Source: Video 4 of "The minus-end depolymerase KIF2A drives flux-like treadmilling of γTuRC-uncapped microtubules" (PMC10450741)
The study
The authors mix purified proteins on glass, with no cells present, and use TIRF microscopy to study how activities found at spindle poles act together on microtubules. γTuRC is a large complex that serves as a template for starting new microtubules. KIF2A is a human kinesin-13, a family known for taking microtubules apart from their ends.

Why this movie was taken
It combines γTuRC and KIF2A in one assay. Human γTuRC, purified from cultured cells, is fixed to the glass; its own signal is not listed among the colours shown. All panels contain 12.5 µM tubulin, about 5% of it fluorescent (magenta). KIF2A carries the red fluorescent protein mScarlet and is shown in cyan. Four panels, left to right: 0, 20, 40 and 100 nM KIF2A. The printed clock runs from 00:00 to 20:00 (min:s), about 5 s per frame. Scale bar 10 µm.

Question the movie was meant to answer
What happens to microtubule formation from γTuRC, and to the microtubules themselves, at different KIF2A concentrations, and where is KIF2A seen?

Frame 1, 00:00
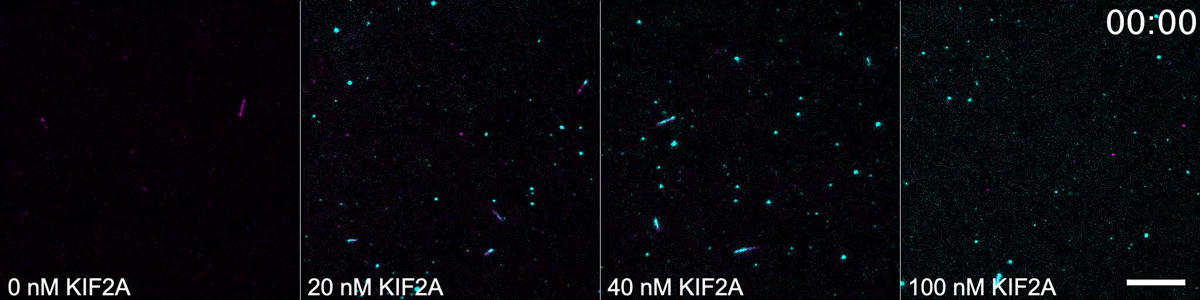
The glass-bound γTuRCs are just starting to template microtubules. Each complex presents a ring of γ-tubulin on which αβ-tubulin can assemble. In other work, the ring caps the minus end while the plus end grows away into solution and switches between growth and shrinkage (PMC7280788). Starting is the slow step, because a nascent tubulin cluster tends to fall apart before it becomes a stable tube. KIF2A opposes assembly: kinesin-13s use ATP to bend protofilaments at microtubule ends and release tubulin. The titration tests whether KIF2A blocks initiation, shortens existing microtubules, or acts at one end in particular, and whether the γTuRC cap shields the minus end.

At clock zero, only a few microtubules, roughly 2-4 µm long, are present at 0, 20 and 40 nM KIF2A. At 100 nM, one short KIF2A-coated body, partly hidden by the label, may be another. With so few, this is not yet evidence of inhibition. KIF2A already binds microtubules at 20 and 40 nM; on one at 20 nM it is concentrated toward one end, but a still frame cannot show whether that is the plus or minus end. Many KIF2A spots lie away from any visible microtubule. They may be KIF2A on γTuRC or very short microtubules, or motor stuck to glass; without a γTuRC signal, these cannot be separated.

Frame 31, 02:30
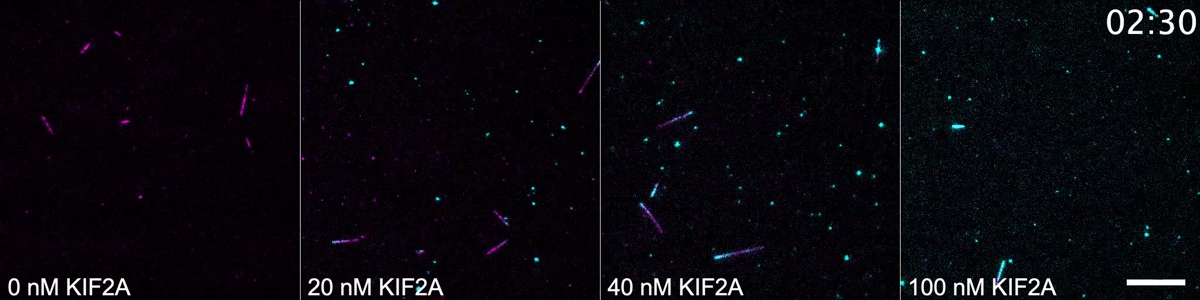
The γTuRC-templated microtubules are elongating mainly from one end, and at 40 nM KIF2A the enzyme does not stop this. Three microtubules there grow by about 3-4 µm in 2.5 min, close to the 1.6 µm/min measured for human γTuRC microtubules without KIF2A (PMC7280788); one briefly loses about 1 µm near 02:00. In each, the KIF2A-rich end advances while the opposite, KIF2A-poor end stays nearly in place. The still end is probably the minus end held by γTuRC, and the advancing one the plus end; a companion movie with labelled γTuRC shows this arrangement. KIF2A therefore seems to bind the growing end and nearby lattice without removing tubulin faster than it is added; the γTuRC cap may keep it from the minus end.

New microtubules also start: several at 0 nM, fewer at 20 and 40 nM. At 100 nM, initiation is not blocked but can fail young: a KIF2A-coated rod starts from a spot at 00:55, reaches about 1.5 µm, is lost by 01:30, then starts again from the same place and reaches over 2 µm. One γTuRC has probably nucleated twice, or a tiny stub survived. The low counts only hint at inhibition.

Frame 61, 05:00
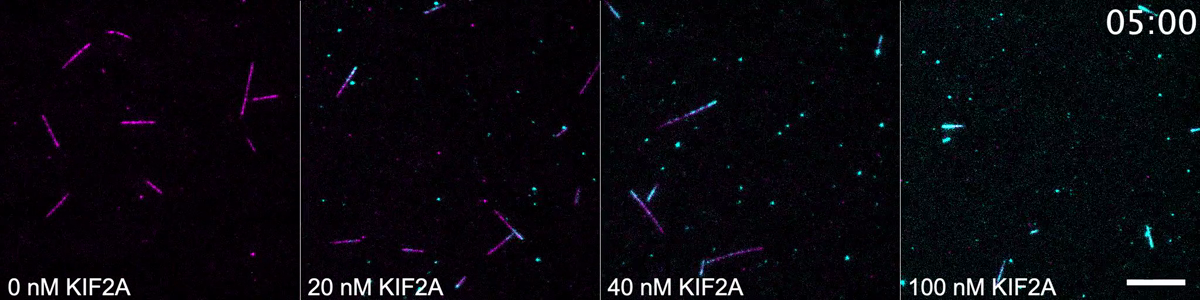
At 40 nM, KIF2A-bound microtubules now show dynamic instability. A short one about 3 µm long loses nearly all its lattice between 02:35 and 02:55, then regrows from the same spot to slightly beyond its former length by 05:00. Loss and regrowth both occur at the KIF2A-rich end while the opposite end stays put, as expected if γTuRC holds the minus end and the plus end undergoes catastrophe and regrowth. A surviving stub or the same γTuRC could have seeded regrowth. Two microtubules without KIF2A also lose 1-1.5 µm after 04:00, so catastrophe does not need the enzyme; whether KIF2A makes it more frequent cannot be judged yet.

Two longer neighbours reach about 10 µm, slightly more than the longest microtubule without KIF2A. At 100 nM, new KIF2A-coated rods appear but stay within a few µm, so only this dose looks short so far. Counts are still similar, about 7-10 per field at every dose. A microtubule of roughly 6 µm at 20 nM and one of about 3 µm without KIF2A each appear within 5 s, too fast for growth. They either landed from solution or, already tethered, swung down onto the glass; both happen in similar γTuRC assays (PMC7280788).

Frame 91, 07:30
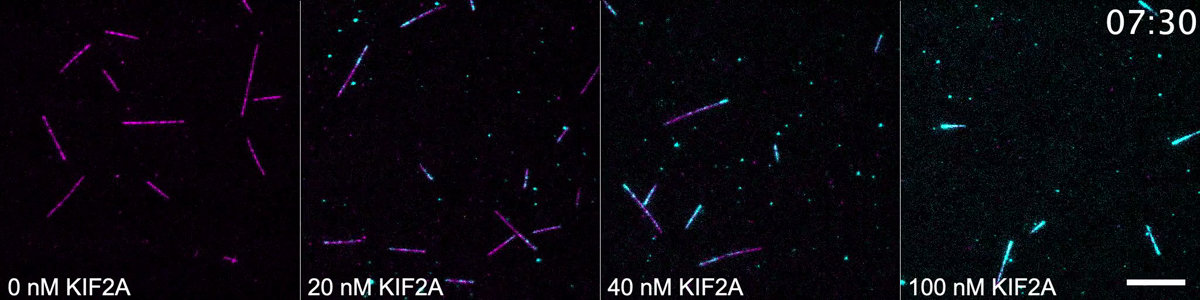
At 40 nM, KIF2A-bound microtubules keep switching between growth and loss at the KIF2A-rich, presumed plus end. The longer of two neighbours retracts about 2 µm there between 05:50 and 06:15, then regrows past its earlier tip. The short one, which collapsed before, grows to about 4-5 µm, drops to below 3 µm by 06:40 and recovers. Their opposite ends barely move, which supports γTuRC retention and minus-end protection.

One longer neighbour breaks this pattern. Near 05:25 a KIF2A spot appears at its previously bare, presumed minus end, and that end then recedes by about 0.8 µm while marks inside its lattice stay put. It has probably lost its γTuRC cap, so KIF2A can remove tubulin there while the other end still grows, the start of treadmilling. A companion movie with labelled γTuRC presents such release as very rare.

Initiation continues: a new rod at 40 nM grows from one end to about 4-5 µm, and others start at 0 and 20 nM. At 100 nM, rods remain few and one vanishes, while a persistent KIF2A spot twice flashes into a short rod, probably a tethered microtubule swinging in and out of view.

Without KIF2A, one microtubule gains about 5 µm but three others lose 1.5-3 µm, so the enzyme can only shift the balance toward loss.

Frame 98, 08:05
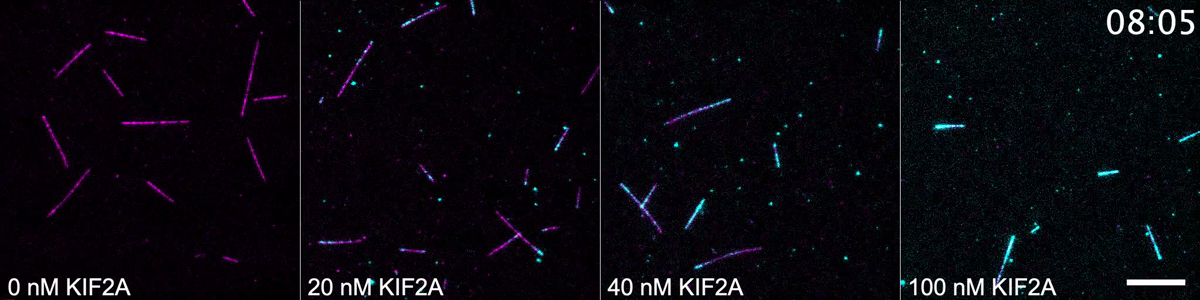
At 100 nM, KIF2A-coated microtubules now show abrupt loss and partial recovery. A rod about 3 µm long halves between 07:35 and 07:40, shrinks to about 1 µm by 07:45, then regrows to about 1.5 µm. Loss and regrowth occur at its KIF2A-rich, presumed plus end while the other end holds position and the stub pivots about it, consistent with γTuRC keeping a protected stub from which growth can resume. A second rod loses over 1 µm at its visible end, but another gains about 1 µm at its KIF2A-rich end, so even this dose permits growth.

The KIF2A spot that flashed into a short rod earlier becomes a rod of 3-4 µm within 10 s, with that spot at one end. It is therefore more likely a microtubule already tethered there, which had grown away from the glass and swung flat, than one landing from solution; both occur in similar assays (PMC7280788).

At 20 nM, one microtubule disappears and at least two shorten while others grow. The 40 nM set is mostly steady or growing, and without KIF2A the microtubules lengthen slightly with no clear loss. Losses also occurred without KIF2A earlier, so these 35 s are too brief to compare frequencies.

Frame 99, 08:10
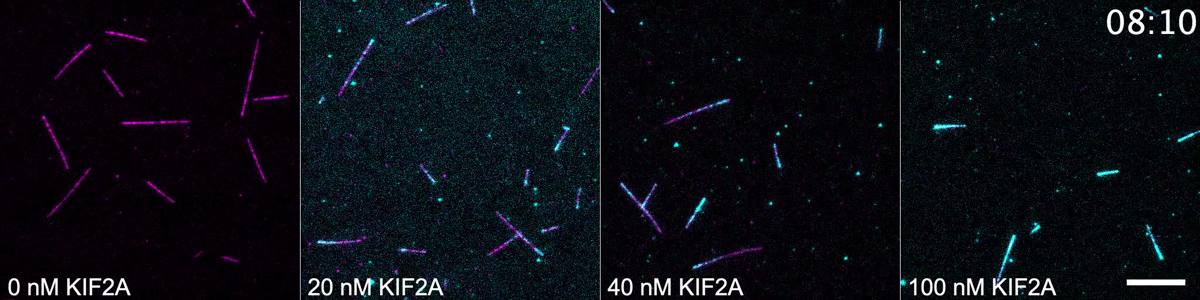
Over these 5 s the microtubules stay essentially the same length at every KIF2A concentration. The one that collapsed at 100 nM remains a short stub, so neither rescue nor further loss is evident.

The change is at 20 nM, where KIF2A signal rises abruptly between and along the microtubules. The lattices look more continuously decorated, and one short microtubule now shows KIF2A out to an end where it was weak before. More soluble KIF2A near the glass, followed by rapid binding, could produce this. However, the jump fills the whole field within one frame and is absent from the other panels, so a shift in focus, illumination depth or detection is at least as likely. Some isolated KIF2A spots do not brighten with the background, which argues against a simple uniform gain.

I would therefore not read this as a confirmed increase in lattice binding. If KIF2A did load, it caused no immediate disassembly; later frames must show whether the signal persists and shrinkage follows.

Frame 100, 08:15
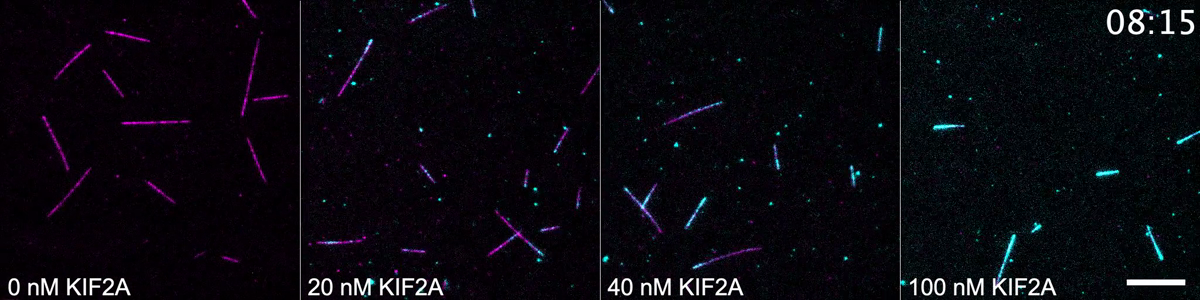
The 20 nM microtubules were not caught in a burst of KIF2A loading. The KIF2A signal between them falls back within 5 s, and lattice decoration becomes patchy again, still strongest toward one end on several microtubules. Their lengths barely change. A brief shift in focus or illumination depth therefore explains the previous frame better than real binding, particularly as faint isolated KIF2A spots are now easier to resolve. The short microtubule that seemed to gain KIF2A at its weak end has mostly lost it there, so that gain should be discounted.

At 40 nM, a KIF2A-bearing rod about 3.5 µm long appears where no microtubule was visible 5 s earlier, too fast for growth of a micrometre or two per minute. A faint tubulin and KIF2A signal had marked one of its ends, but not the other, for about two minutes. It may therefore be a γTuRC-tethered microtubule that grew away from the glass and has now swung down, although landing from solution remains possible. One longer neighbour may have lost up to 1 µm at its KIF2A-rich end, too little to call a catastrophe yet. The 100 nM stub stays short, without clear rescue, and the microtubules without KIF2A are unchanged.

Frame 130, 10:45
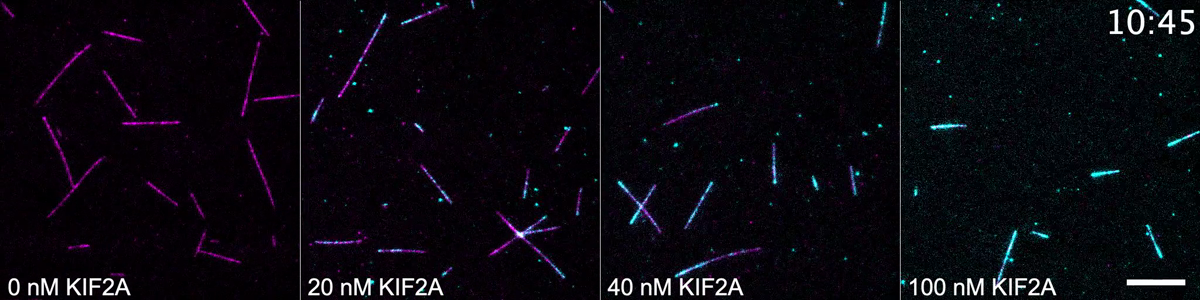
The microtubules keep elongating while individual ends switch between growth and loss, including without KIF2A. There, one about 12 µm long loses roughly 4 µm between 08:40 and 09:05, then partly regrows, while several neighbours gain 3-5 µm and new short ones appear. Catastrophe is intrinsic to tubulin, and the enzyme can at most shift its balance.

At 20 nM, the star of microtubules is probably chance crossing rather than branching. Existing ones grow into or through the junction by their KIF2A-rich ends while their opposite ends stay put. Another microtubule grows until 09:45, then loses about 2 µm within 30 s.

At 40 nM, several KIF2A-rich ends gain 3-4 µm between losses of 1-2 µm. A new KIF2A-coated rod lengthens from about 1 to nearly 3 µm, then shrinks after 09:30 from its growing end back to a spot at its fixed end and is gone by 09:45. Disassembly, not detachment, therefore removes this young microtubule, even though its presumed minus end stayed anchored. Another rod, crossing a tall neighbour, reaches about 3 µm and is gone by 09:35.

At 100 nM, ends gain and lose 1-3 µm, two microtubules grow overall, and the set stays sparse.

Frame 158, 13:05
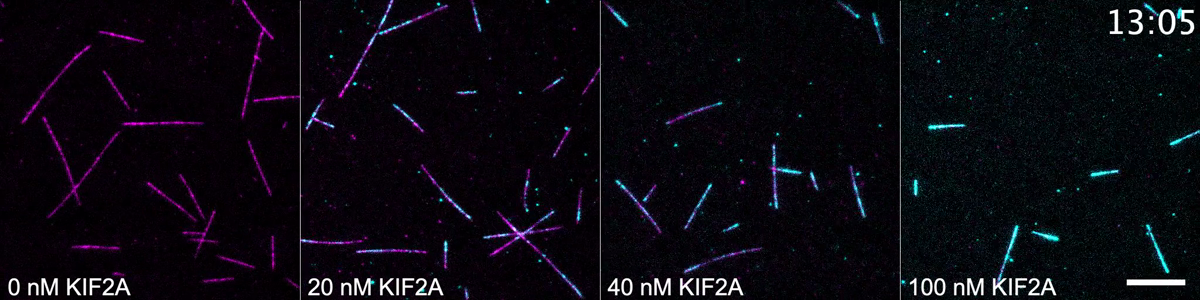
KIF2A-bound microtubules still grow well at 40 nM, so this dose seems to act more through intermittent collapse than by slowing elongation. Two there each add about 4-5 µm at one end, nearly 2 µm/min, much like the fastest growers without KIF2A. Others collapse: the crossing rod falls from about 8 µm to about 2 µm in steps between 11:00 and 11:55, and three longer neighbours each lose 2-3 µm, all from KIF2A-rich ends. A short one shrinks from about 3 µm to under 1 µm by 11:55, then regrows to about 3 µm from the same stationary end, again consistent with γTuRC retaining a protected minus end. Another grows to about 3 µm, then shortens from its growing end to a spot and is gone by 12:25, so disassembly removed it. The new T-shaped pair is probably a crossing, since the younger rod projects past the older lattice. It starts where a rod was lost at 09:35, so the same γTuRC may have nucleated again.

At 100 nM, one rod reaches almost 5 µm, then loses about half at its KIF2A-rich end after 12:40. It appeared at 2-3 µm within 5 s, but from a spot present since 09:55, so it was probably a tethered microtubule swinging into view. Another gains 2-3 µm.

New microtubules appear at 0 and 20 nM, so initiation continues.

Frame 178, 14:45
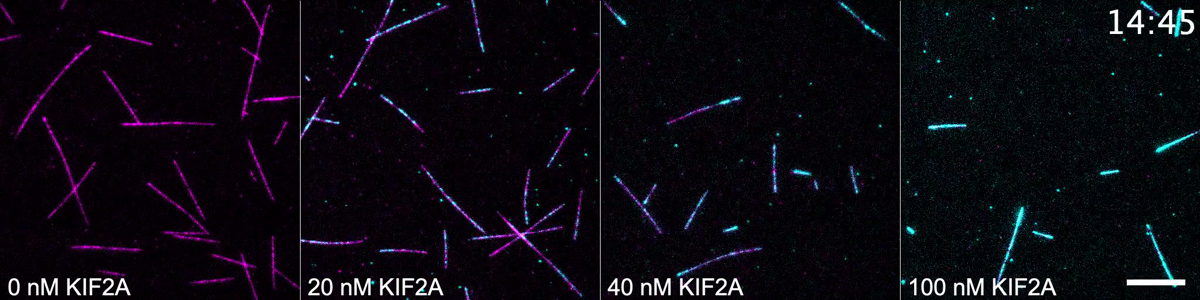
At 40 nM, most of these microtubules now lose lattice in sharp bursts from the KIF2A-rich, presumed plus end. One falls from about 9 to under 3 µm between 13:05 and 13:45, then regrows by about 2 µm; the tall neighbour gains nearly 2 µm by 14:10, then loses over 4 µm. Their opposite ends hold still, again consistent with γTuRC protection.

The T-pair rod behaves differently. After 13:15 its formerly fixed end, which had projected past the older lattice, recedes about 1.5 µm while the far end hardly moves. Near 14:00 both ends then jump over 1 µm the same way. The pair was therefore a crossing, not a branch, and the rod has come loose from its anchor. It has probably lost its γTuRC cap, letting KIF2A remove tubulin from the minus end, but the far end's advance is mostly sliding, so this is not clear treadmilling.

At 100 nM, a rod reaches almost 5 µm, then is replaced by a spot at its stationary end by 14:45, and another loses about 3 µm, while two others gain 2-3 µm. Without KIF2A, several grow, but one loses roughly 9 µm late and two others 3-4 µm: spontaneous catastrophe.

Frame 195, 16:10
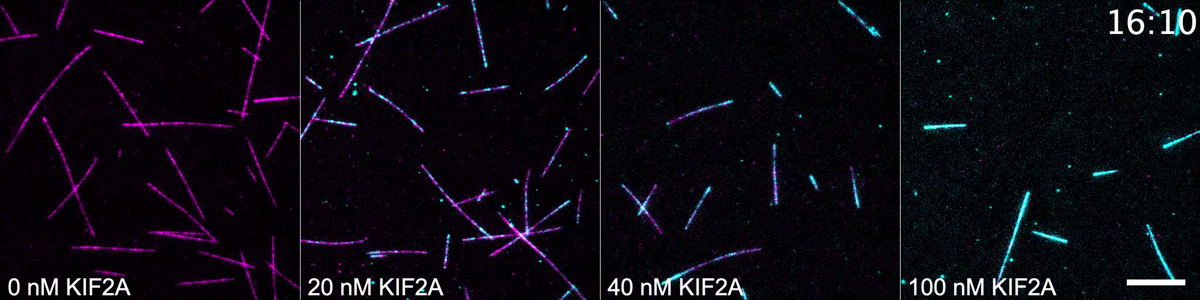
KIF2A-bound microtubules at 40 nM now show the full cycle of initiation, growth and loss. A KIF2A spot extends into a rod about 3 µm long within roughly a minute, growing from one end while the other stays near the spot. At least this spot therefore probably marked a γTuRC template or a tiny microtubule. A longer neighbour loses about 3 µm at its KIF2A-rich end between 15:05 and 15:30, then regrows over 1 µm; a 1 µm stub regrows to about 2.5 µm from its stationary end. Two others gain 2-3 µm.

The T-pair rod, already loose from its anchor, shortens from about 3 µm to nothing between 14:45 and 15:00 without regrowing, unlike the anchored stubs. This fits γTuRC preserving a base for regrowth, though one loss cannot prove it. Another short rod is gone by 15:25, by collapse or detachment.

At 100 nM, two microtubules gain 2-3 µm. A separate rod near the left edge grows to about 3 µm, then collapses within 20 s before 16:10, while the older left-edge spot persists without lasting regrowth. Near the 20 nM star, a rod over 9 µm long appears within 5 s, so it landed or swung down. Without KIF2A, several microtubules lengthen by 3-4 µm.

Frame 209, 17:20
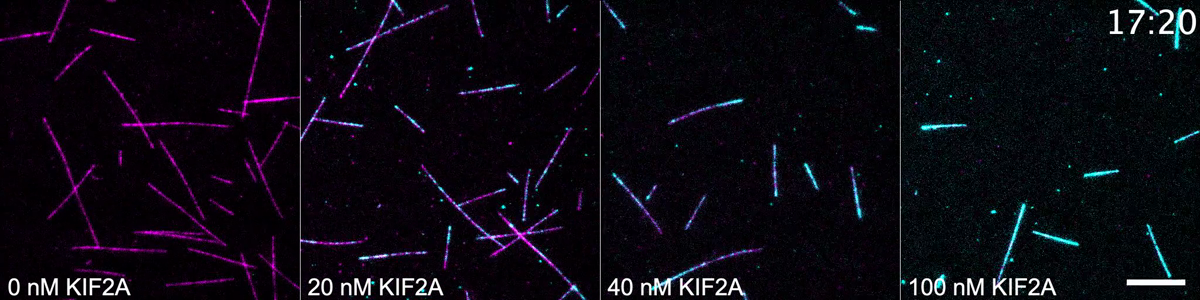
At 100 nM, KIF2A-coated microtubules still alternate growth and loss at the KIF2A-rich, presumed plus end. The longest gains about 1 µm there, loses over 3 µm between 16:45 and 17:10, then starts to regrow. Two others add nearly 2 µm while their KIF2A-poor ends hold still, as expected for γTuRC-protected minus ends. The longest is still about 14 µm, so this dose does not prevent long microtubules. Sparseness is the clearer effect: microtubules are plainly fewer at 40 and 100 nM than at 0 or 20 nM, through less initiation, poorer survival, or both.

Without KIF2A, one very long microtubule loses more than 10 µm after 16:30, another spontaneous catastrophe. At 20 nM, one loses about 5 µm from one end.

At 40 nM, a stub regrows to about 5 µm, while a short rod vanishes by 16:35. The rod that crosses a longer neighbour loses about 4 µm from its KIF2A-rich, crossing end near 17:05 while its far end stays nearly still. Its dynamic end is therefore probably the plus end, and its still end a capped minus end.

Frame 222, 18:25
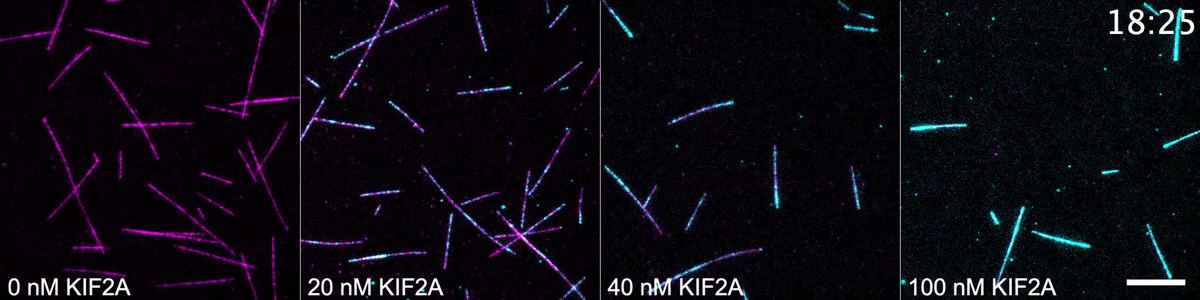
At 100 nM, KIF2A-coated microtubules pass through initiation, growth and catastrophe at the same time, so even this dose does not set one uniform outcome. A KIF2A spot extends into a rod about 2 µm long, with one end staying near its origin, consistent with a γTuRC template or regrowth from a tiny stub. Two other microtubules gain about 2 µm at one end. A third, between 5 and 6 µm long, loses more than half from its KIF2A-rich end between 17:30 and 17:50, then regrows slightly. The longest loses nearly 2 µm by 18:05 and begins to recover.

At 40 nM, a 5 µm rod collapses to a spot by 17:50 and vanishes, while a neighbour gains about 2 µm. The rod that crosses a longer neighbour regrows toward it from the same still end, further support for a dynamic plus end and a held minus end.

Without KIF2A, two microtubules each lose about 10 µm, one by 17:40 and one by 18:25, while others grow; the deepest collapses here are spontaneous. At 20 nM, a rod of about 6 µm appears within 5 s at 17:50, with a faint spot at one end shortly before, so it swung down on a tether or landed.

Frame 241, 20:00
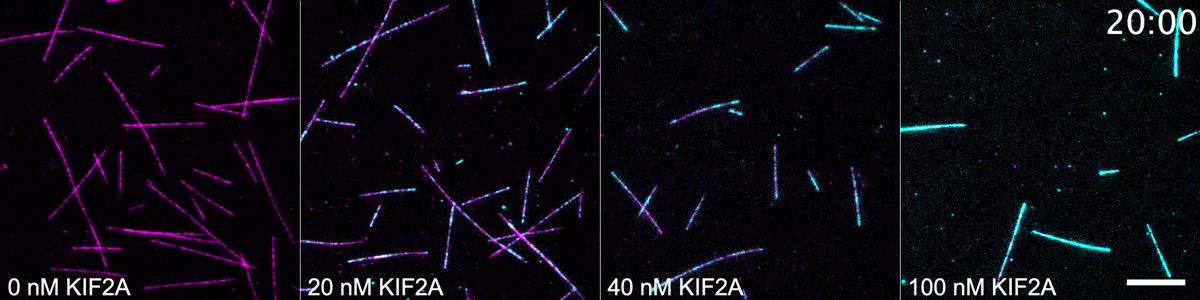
At 40 nM KIF2A, new microtubules still start and survive or fail while very short, so the sparse lattice does not mean initiation is blocked. Two KIF2A-coated stubs each grow from one end while the other stays put, reaching about 3.5 and 2 µm, as expected if γTuRC holds the minus end. The longer starts at the base of the 5 µm rod that had vanished, so the same γTuRC has probably nucleated again, unless an unseen stub survived. The other starts where I see no obvious earlier spot. A third stub, about 1 µm, is gone by 19:45. KIF2A may thin the population partly by removing such young microtubules. The 6-7 µm rod seen by 19:30 appears within 5 s; a faint signal already marked one end, so it may have swung down on a tether rather than landed.

An older neighbour at 40 nM grows by about 2 µm until 19:30, then loses about 3 µm from its KIF2A-rich end, and the enrichment there disappears with the lost lattice. Its other end holds.

At 100 nM, the new 2 µm rod vanishes by 18:55, while one microtubule gains over 3 µm. Microtubules at 0 and 20 nM remain far more numerous, though this is one field per dose.

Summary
ΓTuRC templates microtubules and probably holds their minus ends, while plus ends switch between growth and shrinkage; with more KIF2A there are fewer microtubules, yet those present grow as fast. At 00:00 only a few short ones exist, and at 05:00 counts are still similar, about 7-10 per field. At every dose, ends in steady growth advance at about 1.5-2 µm/min, mostly from one end. One at 40 nM grows from about 4 to over 15 µm by 20:00 from the same fixed end. KIF2A-bound ends also collapse in bursts and regrow (40 nM, 02:35-05:00 and 13:05-13:45; 100 nM, 07:35-08:05). Without KIF2A, spontaneous catastrophes occur too, some larger than 10 µm (16:30-17:20), but sharp losses are roughly twice as frequent per microtubule with KIF2A. New microtubules keep starting at every dose; some young ones at 40 and 100 nM disassemble completely, and sites can start again (100 nM, 00:55-02:30; 40 nM, 17:55-18:40). By 20:00, about 30 crowd the field at 0 and at 20 nM, about 15 remain at 40 nM and 8 at 100 nM, some still over 10 µm.

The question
Partly answered. Microtubule number falls clearly at 40 and 100 nM but not at 20 nM. Formation continues at 100 nM and elongation is not slowed, so KIF2A reduces the population without abolishing nucleation. KIF2A binds along the lattice: patchily at 20 nM, more strongly at 40 nM, and apparently continuously at 100 nM, where the display is near saturation, besides isolated spots. At 20 and 40 nM it is strongest at the dynamic, presumed plus end and weak at the still end; a companion movie with labelled γTuRC shows γTuRC at such a still end. The movie cannot separate less initiation from early loss, because γTuRC is unseen, some rods landed or swung into view already long, and each dose has one field.

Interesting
1. Few but long microtubules at 100 nM: one gains about 7 µm between 16:10 and 20:00, near 2 µm/min. KIF2A may mainly remove nascent microtubules, while older ones escape. Moderately sure of the pattern, less of the cause. Test: add KIF2A before or after nucleation and measure survival by age.

2. KIF2A concentrates on growing ends without stopping them, whereas in a companion movie of uncapped microtubules it sits at minus ends, so γTuRC probably excludes it there. Two exceptions at 40 nM fit this: one end gains a KIF2A spot near 05:25 and recedes about 1.5 µm by 20:00, and a rod that loosens after 13:15 is lost by 15:00. Confident of the events; loss of γTuRC is a guess. Test: label γTuRC and ask whether it leaves before each minus end shrinks, and use ATPase-dead KIF2A.

3. Most isolated KIF2A spots present at 00:00 fade over the movie, and their number falls clearly at 40 nM, by about half at 100 nM, but not clearly at 20 nM. They could be γTuRC-bound KIF2A released over time, motor drawn onto lattice, or simply bleaching. The decline is fairly clear at 40 nM, its cause unknown. Test: label γTuRC, omit it in a control, and vary light exposure.

